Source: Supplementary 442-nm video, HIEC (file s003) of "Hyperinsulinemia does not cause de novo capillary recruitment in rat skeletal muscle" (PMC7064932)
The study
The authors use intravital video microscopy of the extensor digitorum longus (EDL) hind-limb muscle in anaesthetised male Sprague Dawley rats to test how raised insulin at constant blood glucose (hyperinsulinemic euglycemic clamp, HIEC) affects blood flow in the microvasculature.

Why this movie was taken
It shows one 10X field 20 minutes after the start of insulin infusion; a companion movie shows the same field at baseline. The exposed muscle is transilluminated and filmed at 442 nm, where haemoglobin absorbs, so red blood cells look dark; there is no fluorescent label. Plasma alone cannot be reliably detected. Original recordings were one minute at 21 frames/s; how much is shown, and the playback speed, are not stated. The file also contains a red-yellow functional image, computed from the video, which shows only vessels with red cell flow during the recorded minute; its colour scale is not given. Capillary networks are in focus near the muscle surface; arterioles and venules run deeper but are not labelled here. No clock or scale bar.

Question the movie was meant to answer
Which vessels in this field carry red blood cells during the insulin clamp, and how do the cells move through them?

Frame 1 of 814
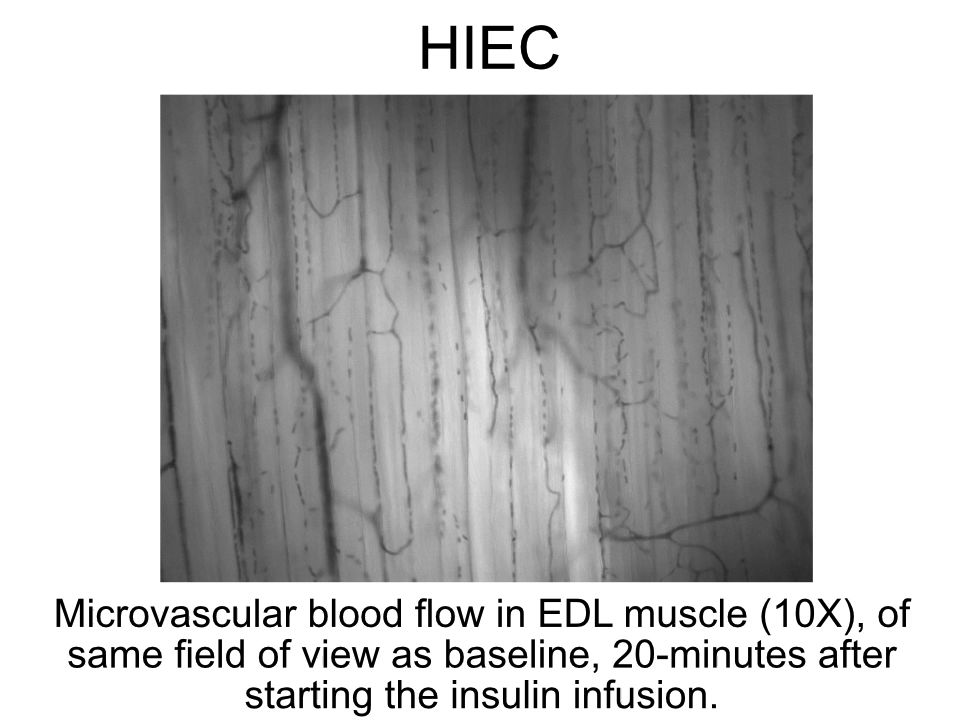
The EDL muscle is supplied here by capillaries that run between long parallel fibres, joined by short cross-links and fed and drained by deeper arterioles and venules. Red cells absorb at 442 nm, so each vessel is visible mainly through the haemoglobin inside it; a capillary holding only plasma would probably go unseen. In resting muscle, arteriolar tone sets how much blood reaches each group of capillaries, and red cells, about as wide as the capillary itself, pass in single file, releasing oxygen to the fibres alongside. Insulin is known to act on endothelium, partly through nitric oxide, and may relax arterioles; the clamp holds glucose constant so that raised insulin can be tested on its own.

Twenty minutes into the infusion, many capillaries across the field contain red cells. Most carry spaced single cells or short trains separated by plasma gaps, while some look almost continuously filled, from dense packing or from cells blurred by fast travel. These include a branch point beside a wide deep vessel and, below it, two long parallel capillaries joined by a cross-link above and by a bend below, where a deeper branch meets them. Wider, out-of-focus vessels, probably arterioles or venules, run beneath with branches joining them. One still shows red cell content, not movement, so which capillaries are flowing, and whether insulin changed this from baseline, remains open.

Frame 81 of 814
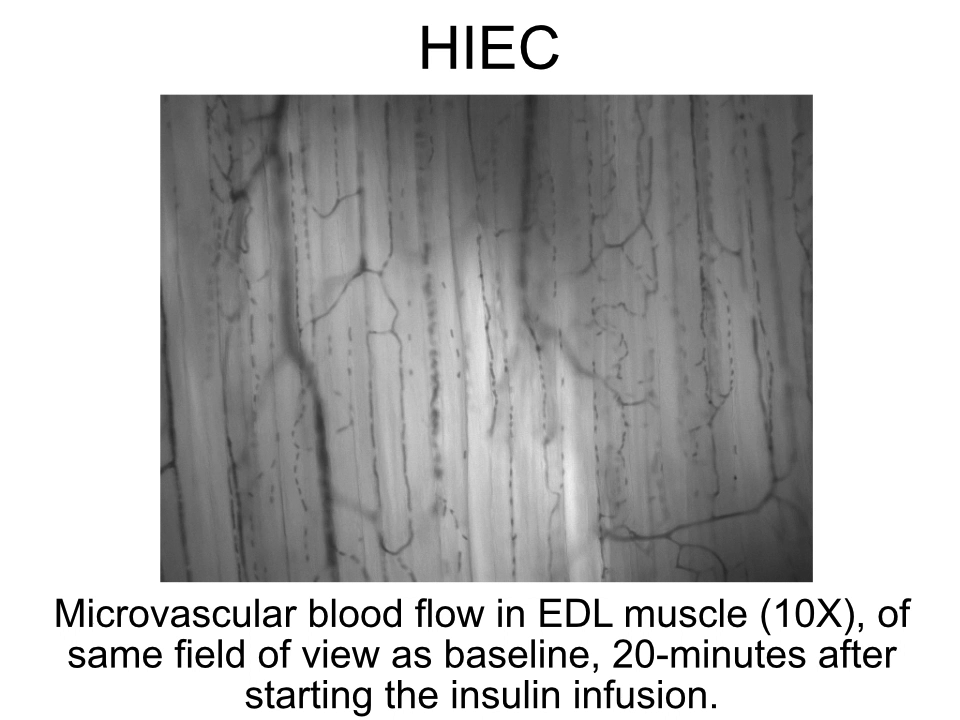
Red cells are moving through most of the capillaries in focus, and their course shows which vessels supply this part of the field and which drain it. Cells spread out from the branch point beside the wide deep vessel: some leave along two capillaries running away from the long pair, some along the oblique link, and some down the limb toward the pair. The cross-link shares that limb between the paired capillaries, and both carry cells the same way, to the bend, where the streams merge into the deeper branch and empty into the wide deep vessel. Since flow converges on it, that vessel acts as a venule; the branch point is the arteriolar end, probably fed by the blurred vessel that meets it from deeper in the muscle.

The slightly defocused mid-field vessel gathers cells from capillaries at its lower fork, so it too drains, and dense and sparse clumps alternate in it. Near frame 45 a plasma gap crosses the branch point into both limb and link, and cells refill them within a few frames. Gaps therefore pass along with the flow. The wide venule keeps its calibre, and an insulin effect still needs the baseline comparison.

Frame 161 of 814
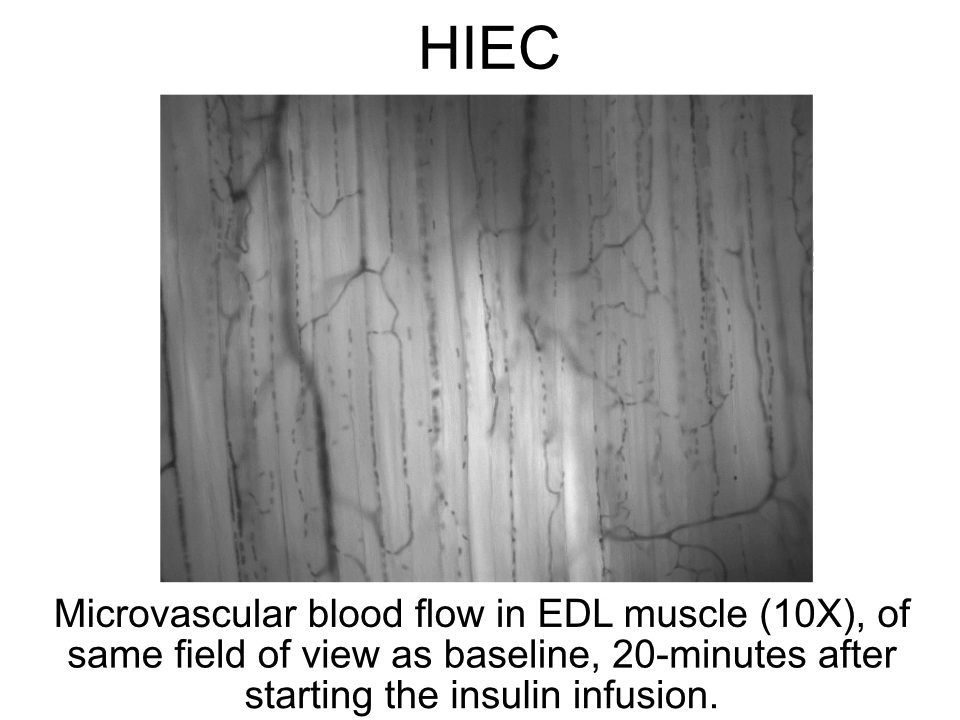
The arteriolar branch point briefly runs short of red cells, and the shortage travels on through the capillaries it feeds. Between about frames 95 and 117 the limb toward the pair and the oblique link break into short trains with long plasma gaps. The gaps then run down both paired capillaries, taking about 20 frames to cover the length of the one farther from the wide venule, and empty much of the bend near frame 123. The two capillaries leading the other way from the branch point also carry gaps, one near frame 115 and the other near 135. By frame 161 closely spaced cells again fill the limb, link and pair.

The delays match the time cells need to travel, and the gaps move on without lasting loss of cells. This argues against a blocked capillary and for fewer cells arriving from upstream, probably because they were divided unequally at an earlier branch. The wide venule keeps its calibre, so the shortage needs no visible change in vessel width here, though small tone changes in deeper arterioles could go unseen.

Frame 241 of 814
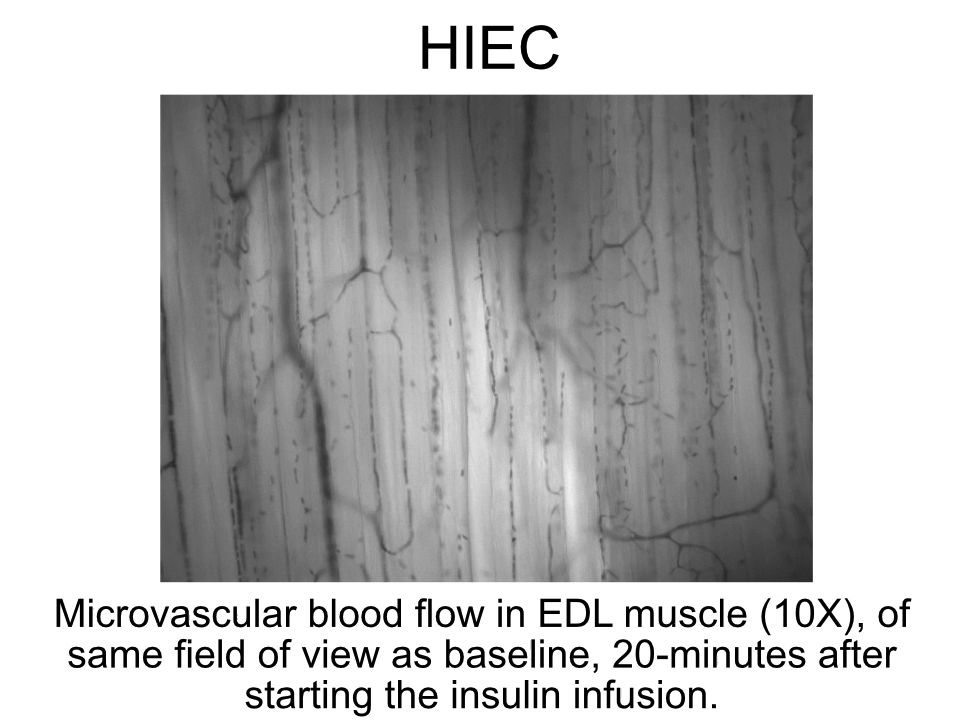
Red cell flow continues through the same network, with only short interruptions. The limb, the paired capillaries and their bend stay well populated. The oblique link opens plasma gaps near frames 217 and 237, but each lasts only a few frames before cells arriving from the branch point close it, so neither marks a lasting fall in supply. Low in mid-field, a branching capillary briefly carries a cluster of cells, then thins to scattered ones. Its cells run into the lower fork of the defocused vessel, so clusters like this can help make the dense and loose packing that alternates there.

A short row of dark cells between two fibres, just below the oblique link, behaves differently: its cells keep their places, shifting by only a fraction of a cell length while their neighbours stream past. They are stalled or creeping, perhaps where the pressures at the two ends of a segment are nearly equal. Plasma may still pass them unseen. The venules show no clear calibre change, and there is no sustained gain or loss of perfused capillaries.

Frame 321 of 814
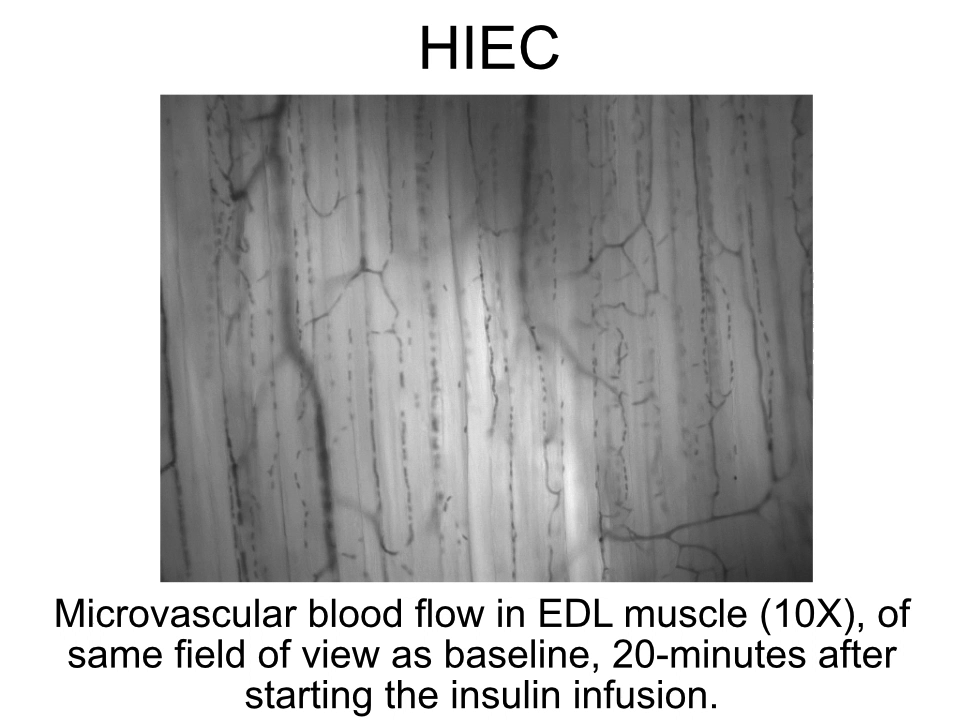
Red cells arriving along the oblique link are temporarily diverted before its end. A plasma gap crosses the branch point near frames 275 to 281. As cells return, they again run down the link, but for about 12 frames (283 to 295) none enters its last stretch beside the wide venule; they turn instead into the side capillaries leaving the link. The last stretch then refills. Cells enter the branch whose local flow draws them, so the pressure difference along that stretch probably fell for a moment, although plasma may have kept moving through it.

The paired capillaries also diverge. From about frame 283 the one farther from the venule thins to separated cells and short trains, and the bend breaks near frame 303, while its partner stays more densely filled. Cell speed in the farther capillary does not rise as the spacing widens, so faster flow does not explain it; fewer cells are entering, probably through uneven sharing at the cross-link junction. The venules keep a similar calibre, so these fluctuations need no visible widening.

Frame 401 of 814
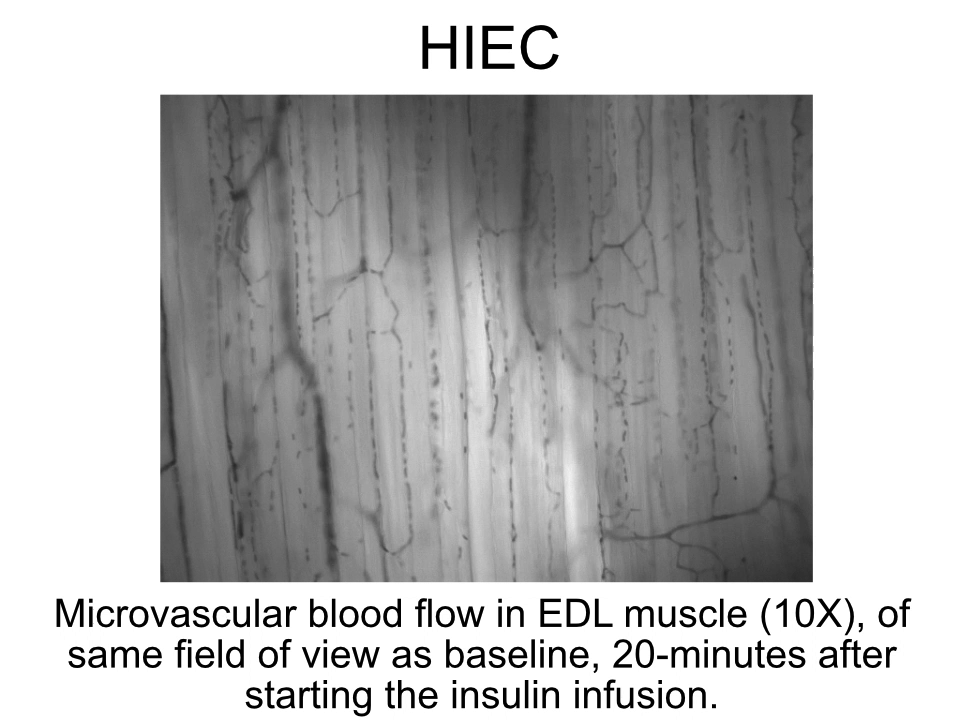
A shortage of red cells passes from one of the paired capillaries to the other. A long plasma gap, followed by a dense train, runs down the capillary farther from the wide venule and reaches the bend near frames 337 to 341, leaving it nearly empty. That capillary then refills with closely spaced cells, while its partner, more densely filled until now, thins to separated cells and is sparsest at about frames 345 to 365. Both are well populated again by about frame 381. Neither shuts, and cells keep a similar speed in both, so the change is in how many cells enter, probably because the cross-link junction divides them unequally.

From about frame 387 the last stretch of the oblique link again receives no cells, while the rest of the link and its side capillaries still do; it remains empty at frame 401. Its earlier recovery from the same state suggests local flow shifting at a junction more than a plug. The venules show no clear calibre change, so I see no new dilation or capillary recruitment over this interval.

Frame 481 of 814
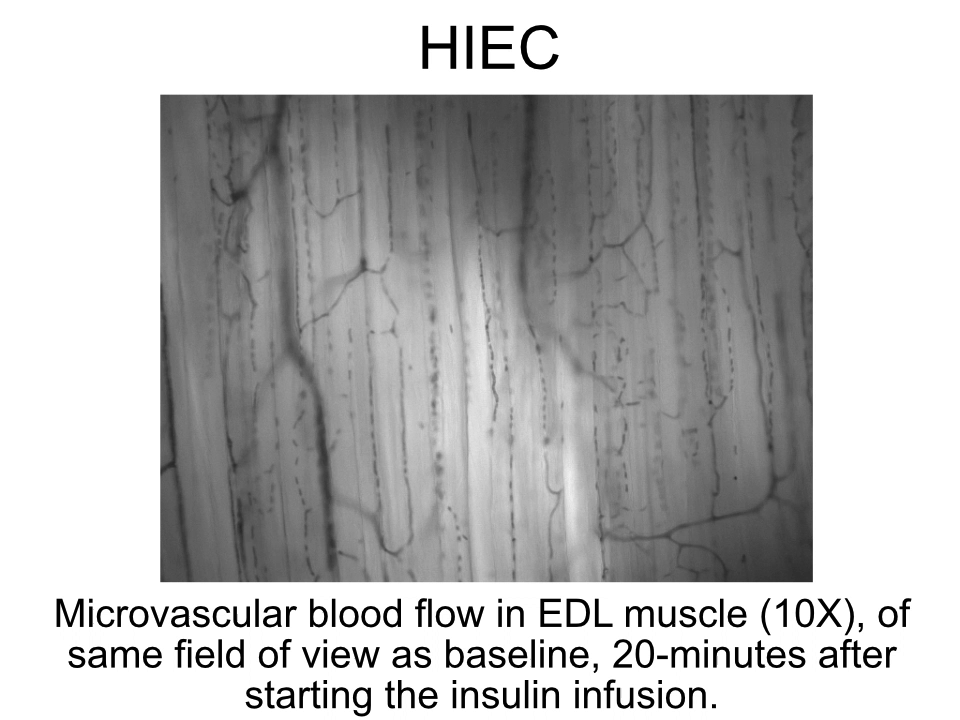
Red cells re-enter the last stretch of the oblique link by about frame 407, restoring this route into the capillary alongside the wide venule. The link then stays mostly filled, with a short gap near frame 447. The limb toward the paired capillaries behaves alike, breaking into short segments near frames 449, 465 and 481, each time for only a few frames. These are plasma gaps carried along by the flow, so the segments visible at the end of the interval do not mean that the limb is losing its supply.

Low in mid-field, a curved capillary alternates between a faint, sparse outline and an almost continuous column of cells. It drains toward the mid-field deep vessel, so its filling is another passing change in what flows through, in a vessel already perfused, and I would not call it recruitment. The venules show no clear calibre change.

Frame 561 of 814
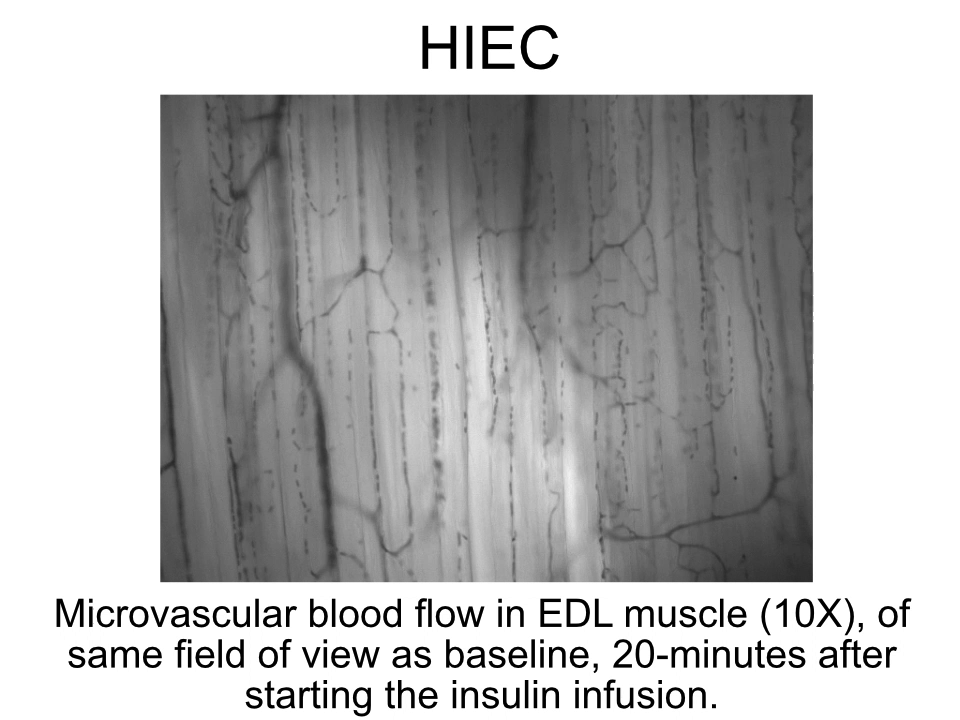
Red cells from the capillary mesh gather into the mid-field deep vessel, which is therefore a venule draining the mesh. Cells run from the mesh along its blurred side branch, up the capillary below and along a second blurred branch, all toward the trunk, and then away along it. In the mesh, short cross-links fill, thin and refill, and a side branch near the lower fork appears and fades more than once, as single cells and short trains pass through vessels that stay open.

Around the arteriolar branch point there is no new change in supply. The capillary of the pair farther from the wide venule thins and refills slightly, broadly following what its feeding limb carried some 14 frames earlier, the time cells take to travel between them. So a full limb beside a sparse capillary can simply be two moments of the same moving column. No venule shows a clear change in calibre, and no capillary shows lasting gain or loss of cells; perfusion looks variable locally but steady overall.

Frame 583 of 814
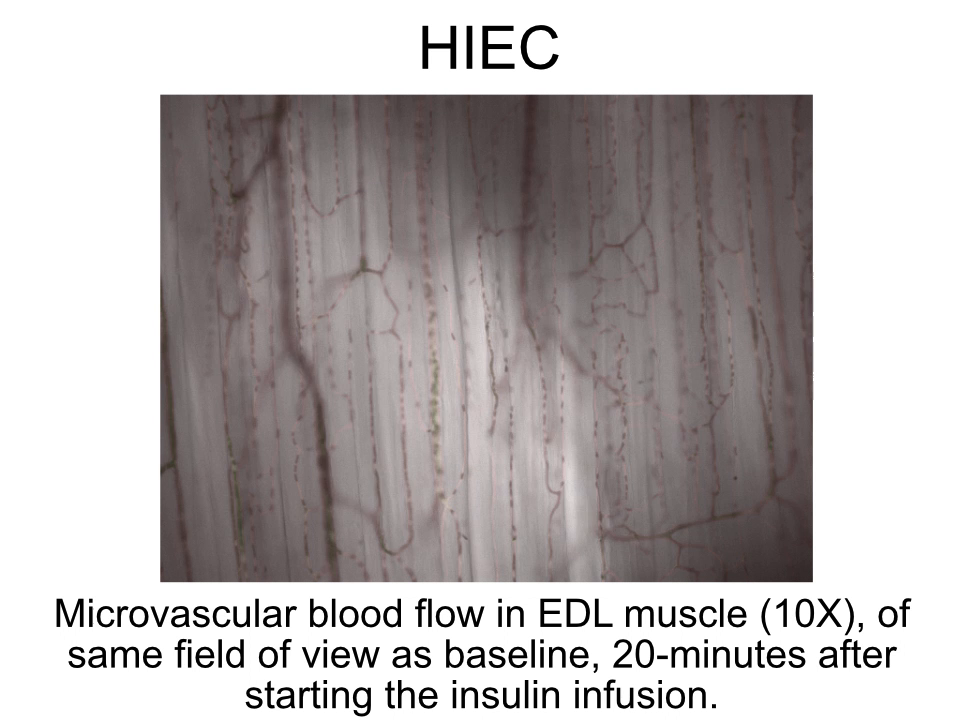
Red cells continue to pass through the same capillaries, and the movie now begins to blend in the computed map of where they flowed during the recorded minute. The spreading tint is therefore a summary of the recording, not a new response to insulin. Beneath it, supply still fluctuates: the limb from the branch point toward the paired capillaries briefly loses its cell column next to the junction, then refills, while the oblique link thins and regains cells.

The emerging map marks the branched junction, the paired capillaries and many long single-file capillaries, supporting the earlier reading that they carry moving cells. Its signal already looks strong along the defocused mid-field vessel, where dense and sparse packing alternated. If the map is built from changes in haemoglobin absorption over time, as is likely, such passing clumps would raise its signal, so strength need not mean speed. The map is still only partly blended in, so a faintly marked vessel cannot yet be called unperfused.

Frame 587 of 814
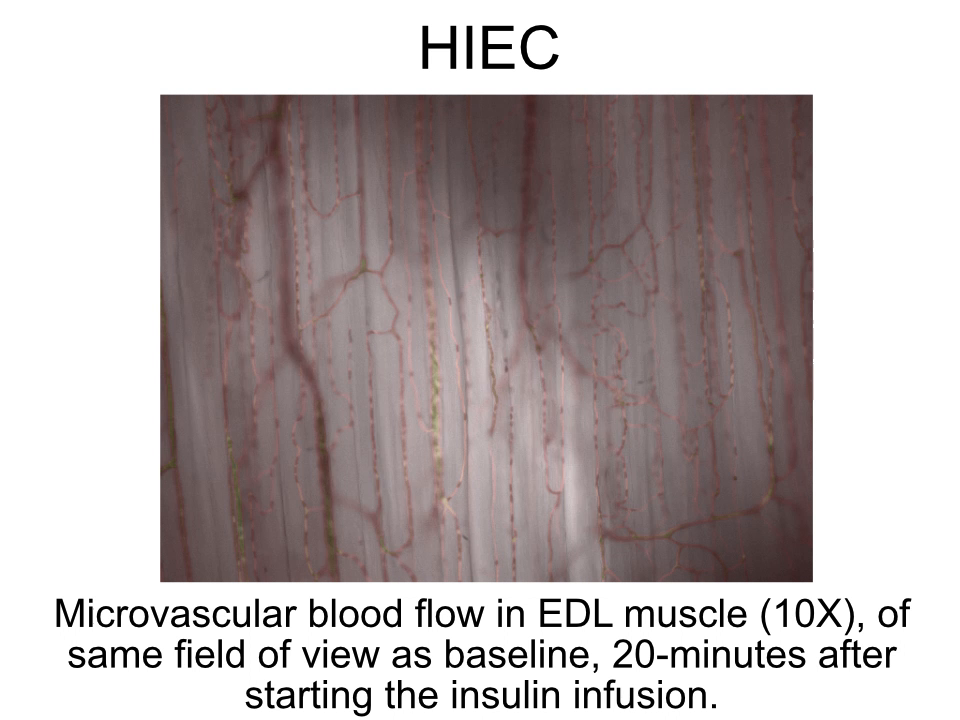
Red cells have, over the recorded minute, travelled along far more of this network than any single moment shows, because a capillary holds only a few of them at a time. The strengthening flow map joins spaced cells into continuous paths. The oblique link is now traced from the branch point to the capillary alongside the wide venule, and the paired capillaries and the bend between them are marked throughout. A thin capillary beside the defocused mid-field vessel, which showed only scattered cells, emerges as a long path meeting that vessel's lower fork. In the live frames its cells ran one by one down to the fork and joined the stream draining through the defocused vessel, at less than half the speed of cells in the paired capillaries. This supports intermittent passage rather than closure, and the rapid filling-in is the map's fade, not recruitment.

Some straight dark lines between fibres stay unmarked, so they are probably fibre borders rather than blood-filled capillaries. The wide deep vessels are also marked, as expected of venules carrying the capillaries' outflow. Signal strength still cannot be read as speed, and an insulin effect needs the baseline map.

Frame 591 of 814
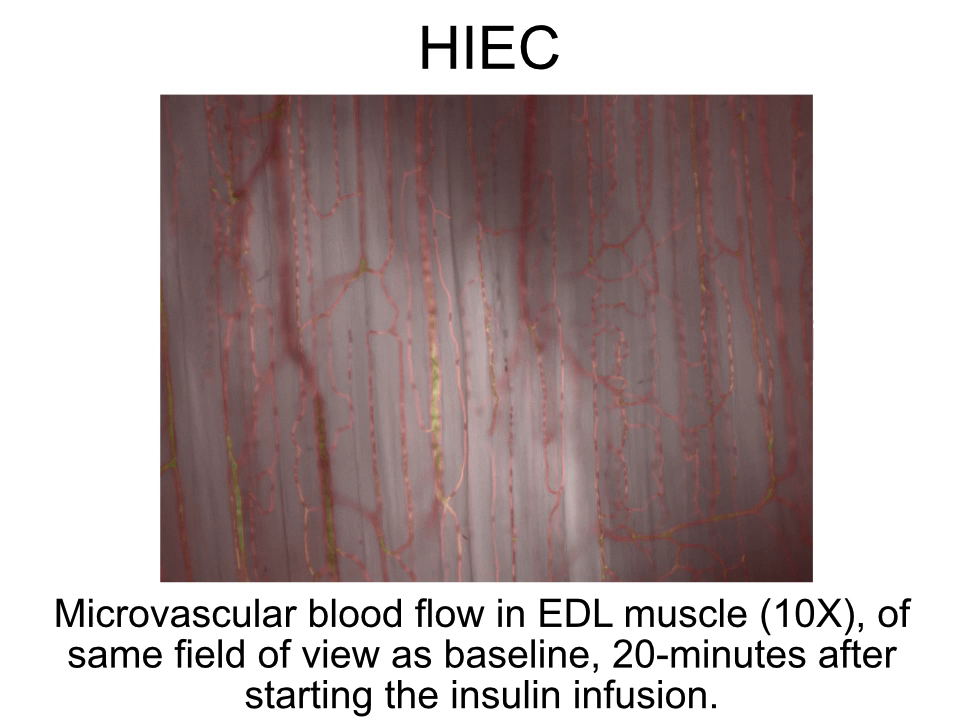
Capillaries carrying red cells are now traced as nearly unbroken routes, as the map fades in further over the same recording; perfusion itself shows no new change. Cells keep moving beneath it, and gaps and trains still shift along the paired capillaries. A crooked side link beside the wide venule, and a hooked branch joining the defocused mid-field vessel, now stand out as flow paths, so cells can pass between neighbouring capillaries as well as along the fibres.

The map marks the wide venule more strongly below its bend than above. Its cells ran upward past the bend and moved somewhat faster above it, where the vessel is blurred and the signal weaker, so the signal follows focus and uneven cell packing more than speed.

Two short rows of dark segments between fibres, one below the oblique link and one near the mid-field deep vessel, take little tint. Their cells held nearly the same places through the live frames, so they are stalled or creeping red cells. Whether insulin altered these paths still requires the baseline map.

